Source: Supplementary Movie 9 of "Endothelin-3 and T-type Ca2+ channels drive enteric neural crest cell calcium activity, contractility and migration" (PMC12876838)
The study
Enteric neural crest cells travel along the embryonic gut and later form its nervous system. The authors image dissected mouse guts kept in culture and study calcium activity in these cells, their migration, and their mechanical interaction with their surroundings.

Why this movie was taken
It follows an E11.5 gut for 24 h while the cells enter the colon, to look at the cells and the surrounding mesenchyme in the intact organ. No drug treatment is mentioned. The image is a single greyscale fluorescence panel. The signal is most likely GCaMP6f, a calcium reporter expressed in neural crest cells (Ht-PA::Cre), but the movie's description does not name the marker; no separate mesenchyme marker is mentioned. Guts in this study were usually held in agarose gel. The file opens with a text card; a clock in hours is printed at lower left, and grey arrows added by the authors mark areas to watch. Scale bar 100 µm. The frame interval is not stated.

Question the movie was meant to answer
While neural crest cells are in the colon, does the surrounding tissue move, and if so where and in which direction relative to the cells?

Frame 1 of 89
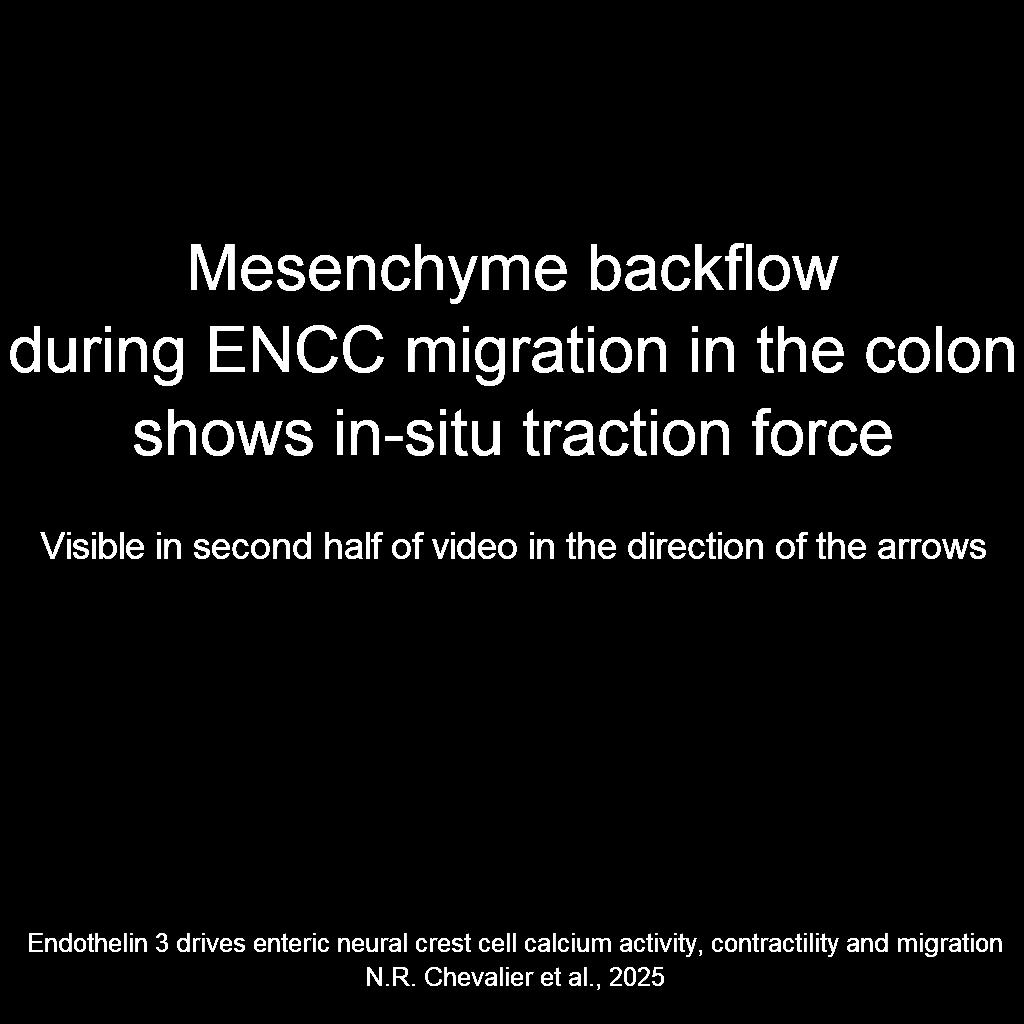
Enteric neural crest cells (ENCCs) build the gut's nervous system by colonising it from the outside. In the mouse, vagal ENCCs enter the foregut around E9.5 and advance rostro-caudally as chains within the mesenchyme, reaching the caecum and proximal colon around E11.5 and the distal colon about three days later. GDNF acting on RET, and endothelin 3 acting on EDNRB, sustain this advance; when endothelin signalling fails, the distal colon stays aganglionic, as in Hirschsprung disease. To crawl, a cell grips matrix or neighbouring cells, largely through integrins and cadherins, and contracts its actomyosin. Its substrate should therefore be pulled rearward, and mesenchyme soft enough to yield would visibly move against the direction of migration.

The experiment looks for that reaction in an intact, untreated colon over 24 h. Other processes could also displace mesenchyme: tissue growth, bending or relaxation of the explant, or early smooth muscle contraction. Backflow confined to the region around the ENCCs would argue better for traction than whole-organ drift.

No tissue is visible yet, so the starting state of the cells is unknown. The opening card gives only the authors' interpretation, that mesenchyme flows backward in the second half, which the coming frames must support.

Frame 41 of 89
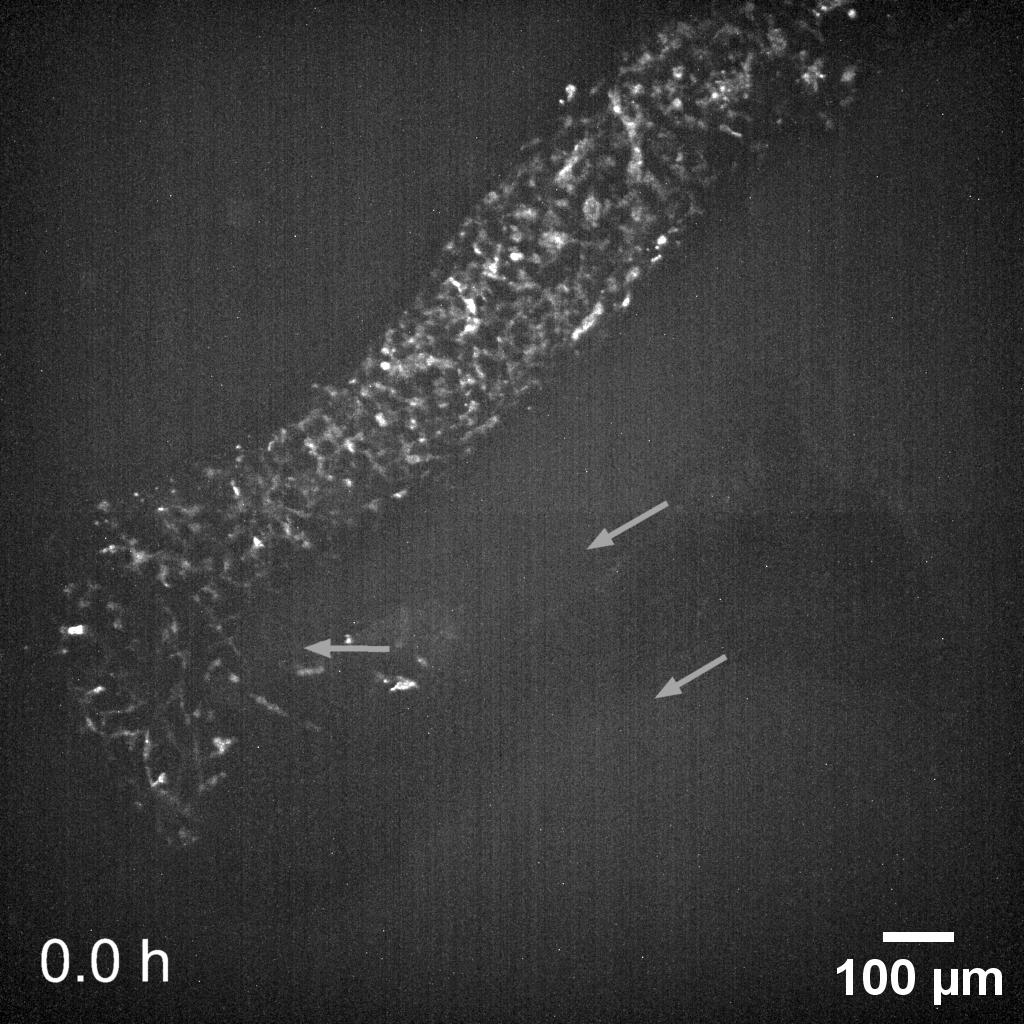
At the start of the culture (0.0 h), the ENCCs have filled the terminal small intestine and reached the caecum, but have barely begun to enter the colon. Behind the front they form a dense, interconnected mesh around the gut tube. In the probable caecal bulge at the bend, the mesh thins into branching strands, the chain-like arrangement typical of an advancing front. A few elongated cells lie about 100–250 µm beyond it. These are probably pioneers entering the proximal colon, although cells crossing the mesentery, a known shortcut at this stage, could occupy a similar position.

Some cells are much brighter than their neighbours, but one time point cannot separate calcium activity from reporter level or depth. The colonic mesenchyme ahead is only a faint haze. The arrows point back toward the caecum, against the expected colonward migration; they mark the authors' prediction, and no tissue movement can be judged yet.

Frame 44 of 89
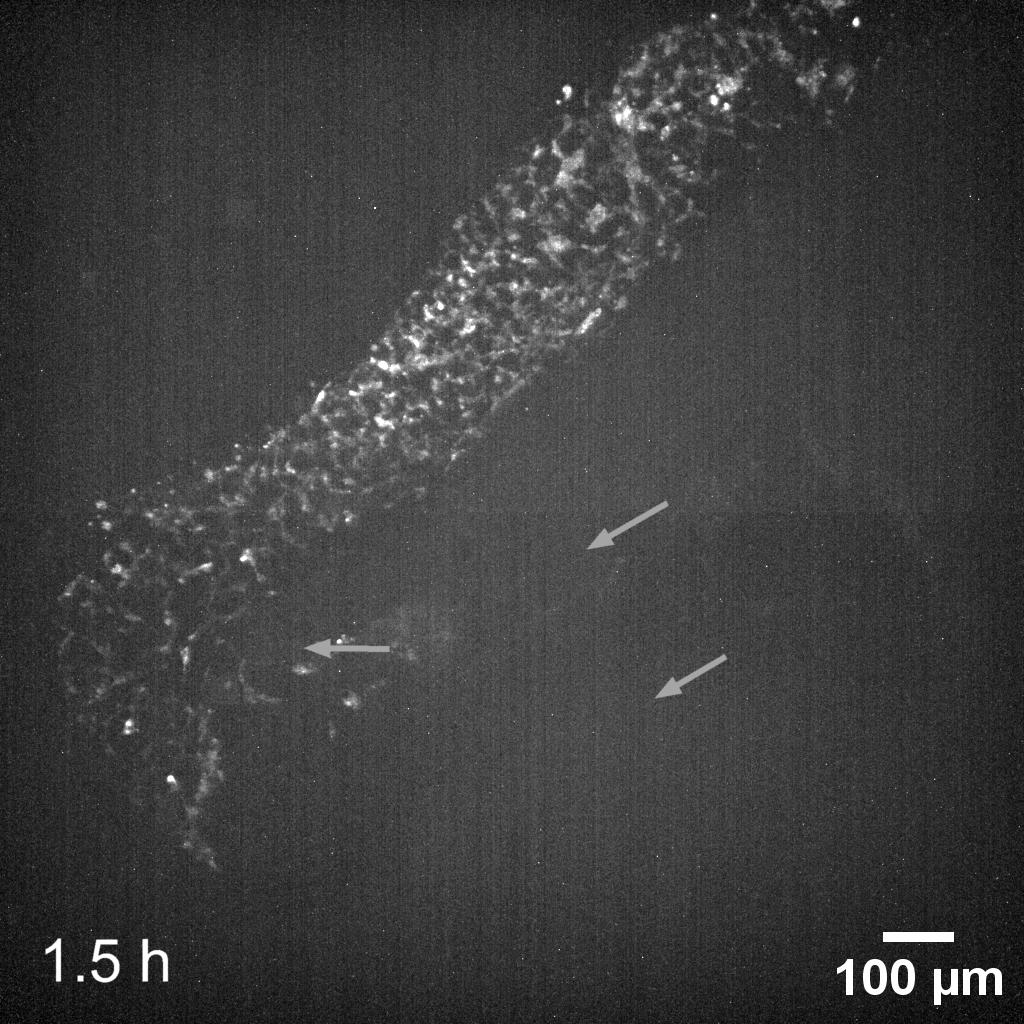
The ENCC front is advancing within the caecum, while the mesenchyme shows no clear net movement. At the far end of the probable caecal bulge, loose strands have drawn into a more continuous chain whose tip extends about 50 µm in 1.5 h, mostly during the first hour. That is close to the tens of micrometres per hour reported for ENCCs elsewhere. Probably, cells follow one another along shared contacts. The isolated cells ahead change brightness and arrangement too much to trace, so their entry into the colon remains unproven.

Behind the front, the mesh keeps its overall position while many cells brighten or dim between half-hourly time points. An elongated cell at the gut's edge and a rounded cluster stay nearly fixed, so the organ is not simply drifting. Intermittent calcium activity could explain the flicker, but so could cell movement or changing depth, and this sampling would miss most brief transients. The faint colonic haze is nearly stationary: backflow is not evident yet.

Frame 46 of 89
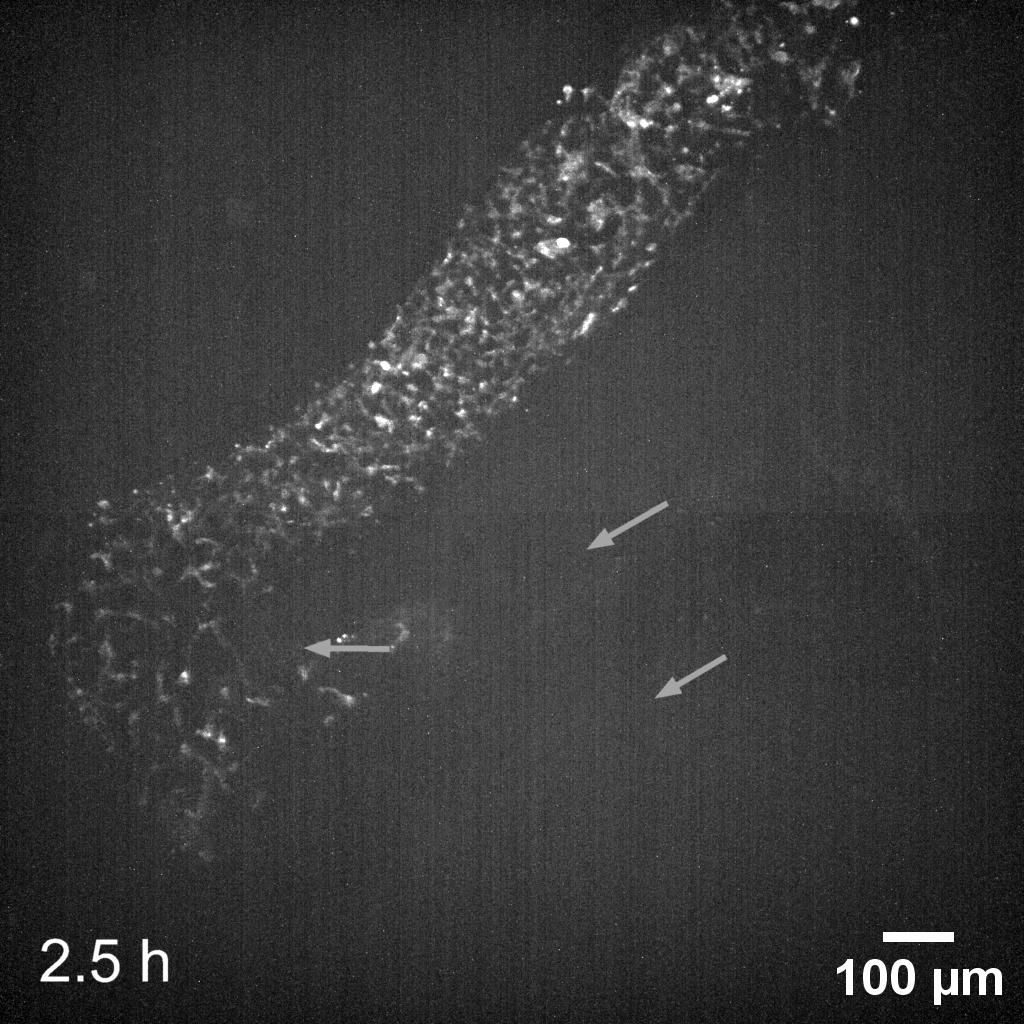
The ENCC front now rearranges within the caecum rather than advancing. The leading chain's tip stays within about 15 µm of its 1.5 h position, while the compact strand behind it loosens into thinner branches with cells on both sides. The front probably moves in bouts: chains form, break and reconnect as cells exchange contacts, so the earlier 50 µm extension should not be read as a steady speed. Beyond the caecum, one rounded cell becomes elongated by 2.5 h without clear net displacement, consistent with protrusion and probing, though an adjacent cell could contribute.

In the ileal mesh, one broad cell or cluster brightens at 2.0 h and fades by 2.5 h in place, as a close neighbour becomes very bright. Such reversible changes fit calcium activity better than migration, but half-hourly sampling cannot show whether the two are linked. The elongated edge cell and the faint colonic haze hold their positions, so no mesenchymal backflow is detectable yet.

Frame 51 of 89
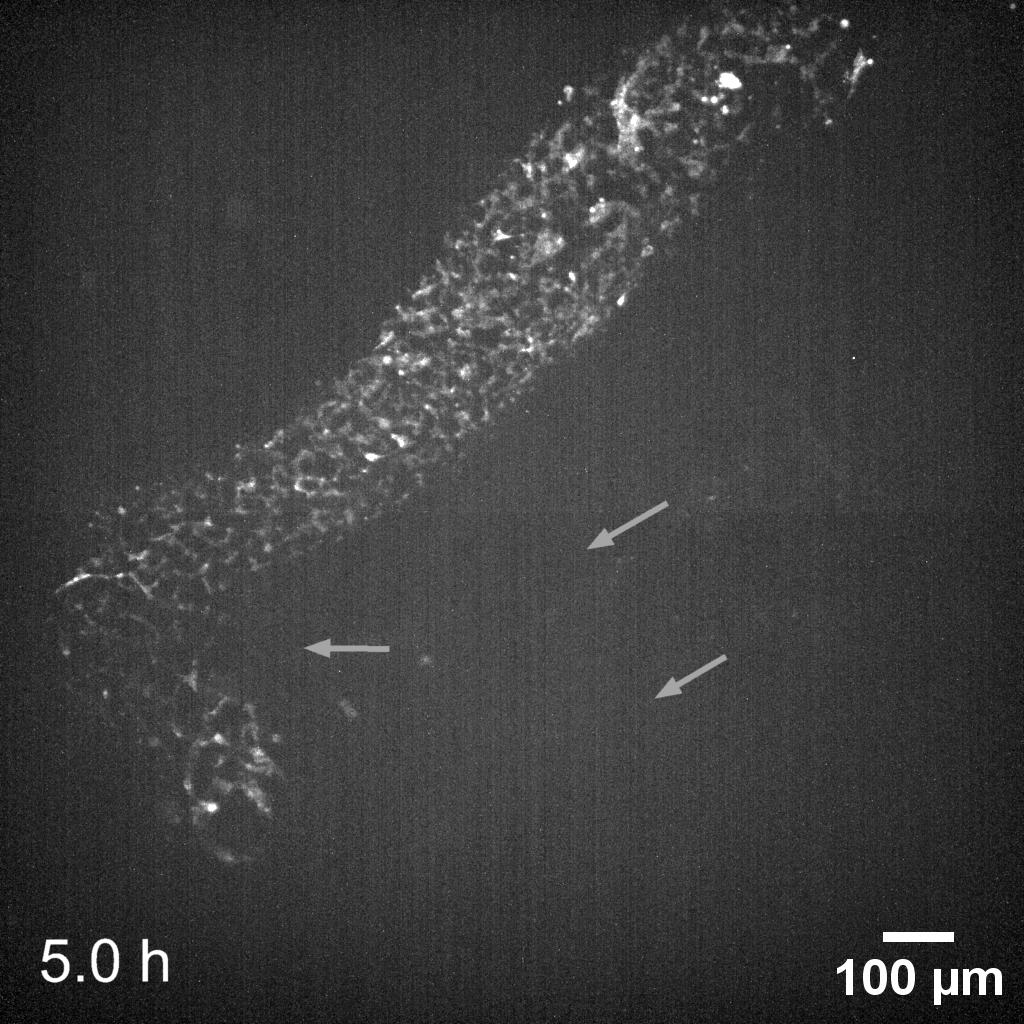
The ENCC front spreads sideways and consolidates instead of pushing farther along the caecal bulge. Its sparse strands gather into a denser network of loops at the far end. The colon-facing side of this network shifts about 40–50 µm, mostly by 4.0 h, while the tip hardly advances lengthwise. Probably the cells have reached the caecal end and are spreading around it, making new contacts as others follow. The outer bulge looks sparser, through cell departure, dimming or a change in depth.

Ahead, a faint cell seems to move about 50 µm away from the caecum, mainly after 3.5 h, although its dimming makes its identity uncertain. A neighbouring cell barely moves.

In the ileum, scattered bright cells give way to a more reticular pattern, so cells remodel their contacts within a colonised region that keeps its overall shape. The rounded clusters stay in place, again arguing against organ drift. The colonic haze offers only faint, inconsistent features near the arrows, so backflow is still not demonstrated.

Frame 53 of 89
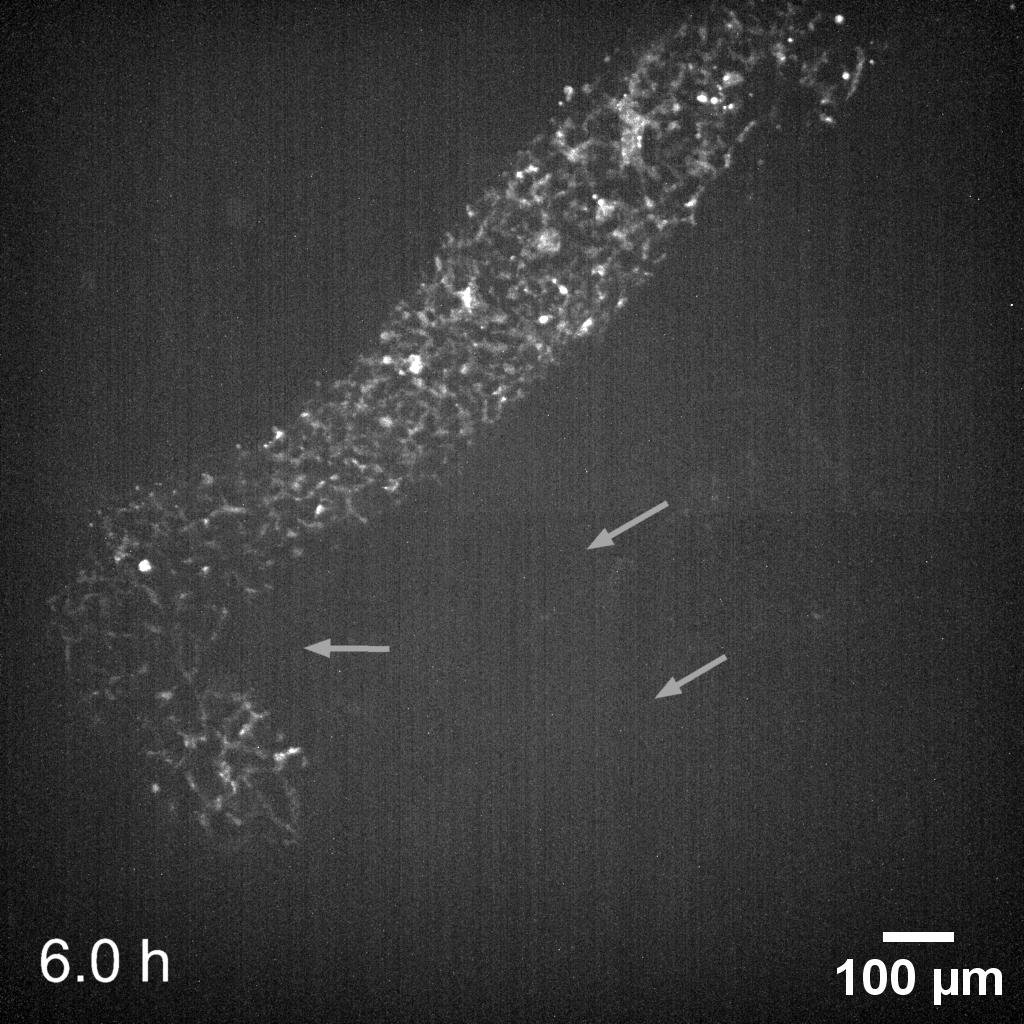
The ENCCs keep widening their network at the caecal end, mainly toward the colon. The colon-facing edge advances roughly 35 µm in an hour, spread over both half-hours, while the tip gains no length. The broad loops there become thinner, branched strands that interconnect and also reach toward the opposite side. Probably, cells crawl into open spaces between strands and form new contacts, filling the caecal end before the main front enters the colon. The bright chain at the outer bend is replaced by fine strands across the bulge, so the earlier sparseness there need not mean that cells had left.

The two isolated cells ahead barely move by 5.5 h, then fade almost completely by 6.0 h, so the earlier apparent advance cannot be followed. Lower calcium or a deeper position could explain their loss.

In the ileum, individual cells brighten and dim while the larger clusters stay in place. The colonic haze still offers no feature that moves consistently, so mesenchymal backflow remains undetected.

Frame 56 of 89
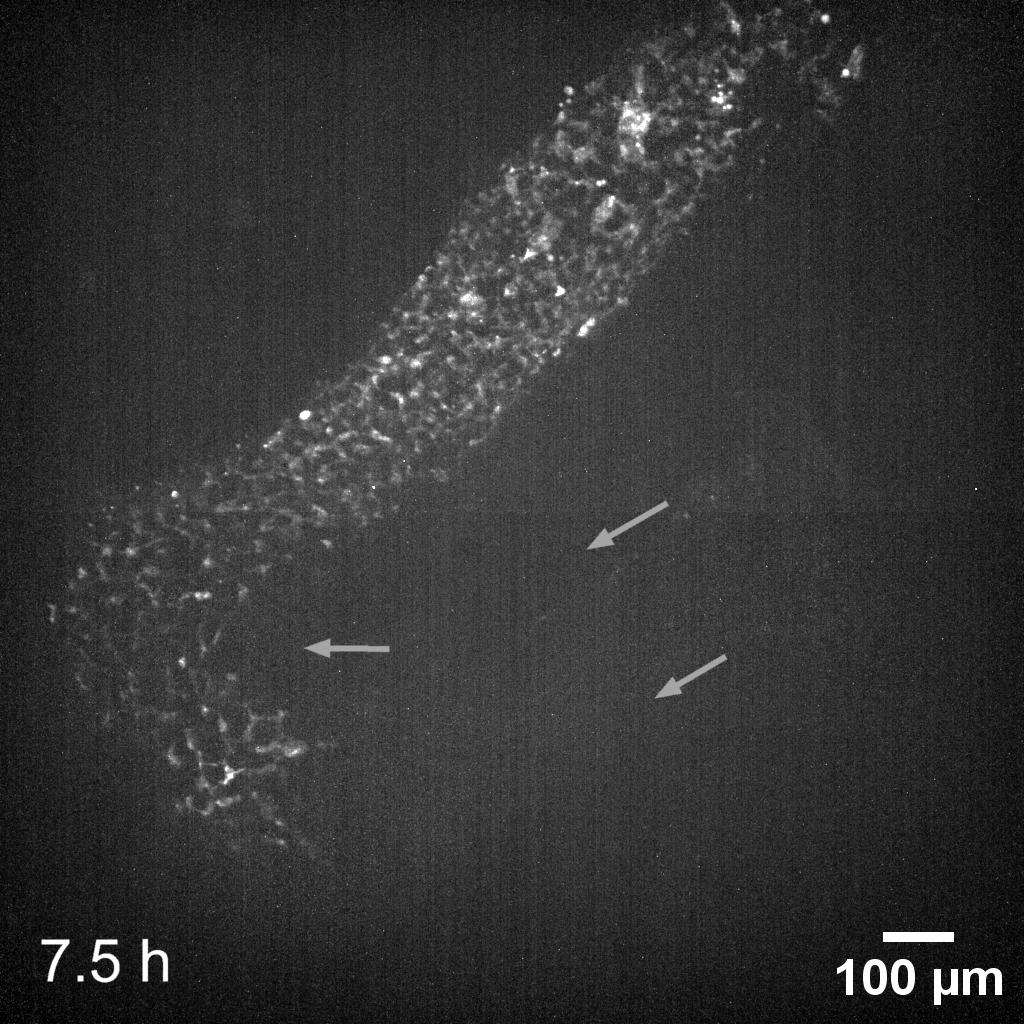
The ENCC front extends toward the colon along two faint processes or cells, while cells behind it fill in the caecum. The front's lower tip gains roughly 50 µm, mostly by 7.0 h, and fine signal appears about 35–40 µm beyond a bright cell on the colon-facing edge, which itself barely moves. Probably thin protrusions or dim leading cells explore the tissue ahead of a better-anchored strand. The network's trailing side thins as its far-side strands disappear, so the front's bias toward the colon comes partly from redistribution, although dimming could contribute. More short strands and cells now occupy the bend, consistent with followers arriving or brightening.

In the ileum, one cluster stays bright until 6.5 h and then fades in place; another brightens at 6.5–7.0 h and fades by 7.5 h. Stationary, reversible changes of this kind again favour calcium activity, while the steady edge cell and large cluster argue against organ drift. The colonic haze is too faint to track, so mesenchymal backflow remains undetected.

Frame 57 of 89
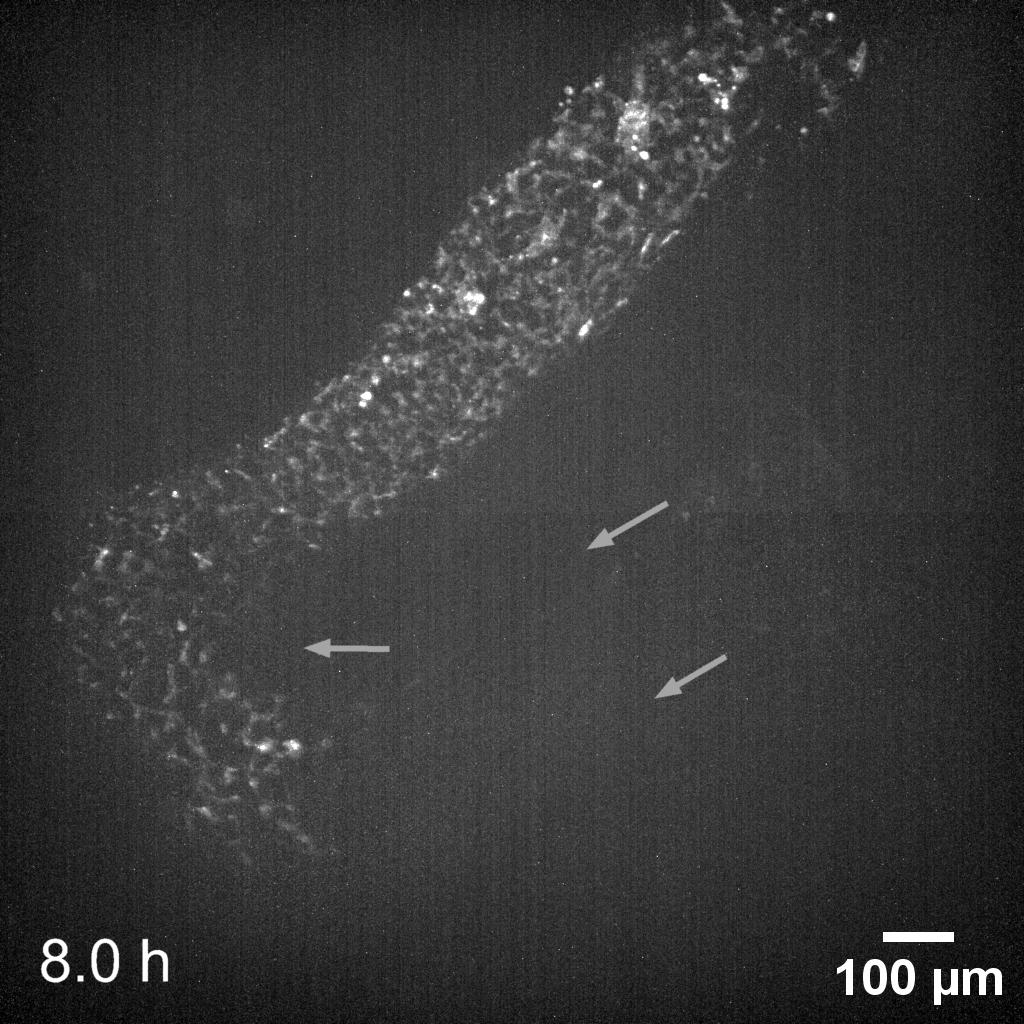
The ENCC front holds its ground in the caecum this half-hour, while the foothold it had just gained becomes clearer. The fine extension at the network's lower tip now appears as a brighter, beaded strand in almost the same place, so it probably contains at least one leading cell rather than only a thin protrusion. The bright cell on the colon-facing edge stays put, with a faint spot still about 45 µm ahead of it. The branched cell at the network's centre dims as strands around it become more continuous, consistent with contact remodelling or uneven reporter signal.

In the ileum, one bright cell disappears and a pair appears about 85 µm away. Migration over that distance in 30 min would be implausibly fast, so separate cells probably changed calcium level. A nearby cluster brightens in place. The steady edge cell again shows little organ drift, and the colonic haze shows no measurable backflow.

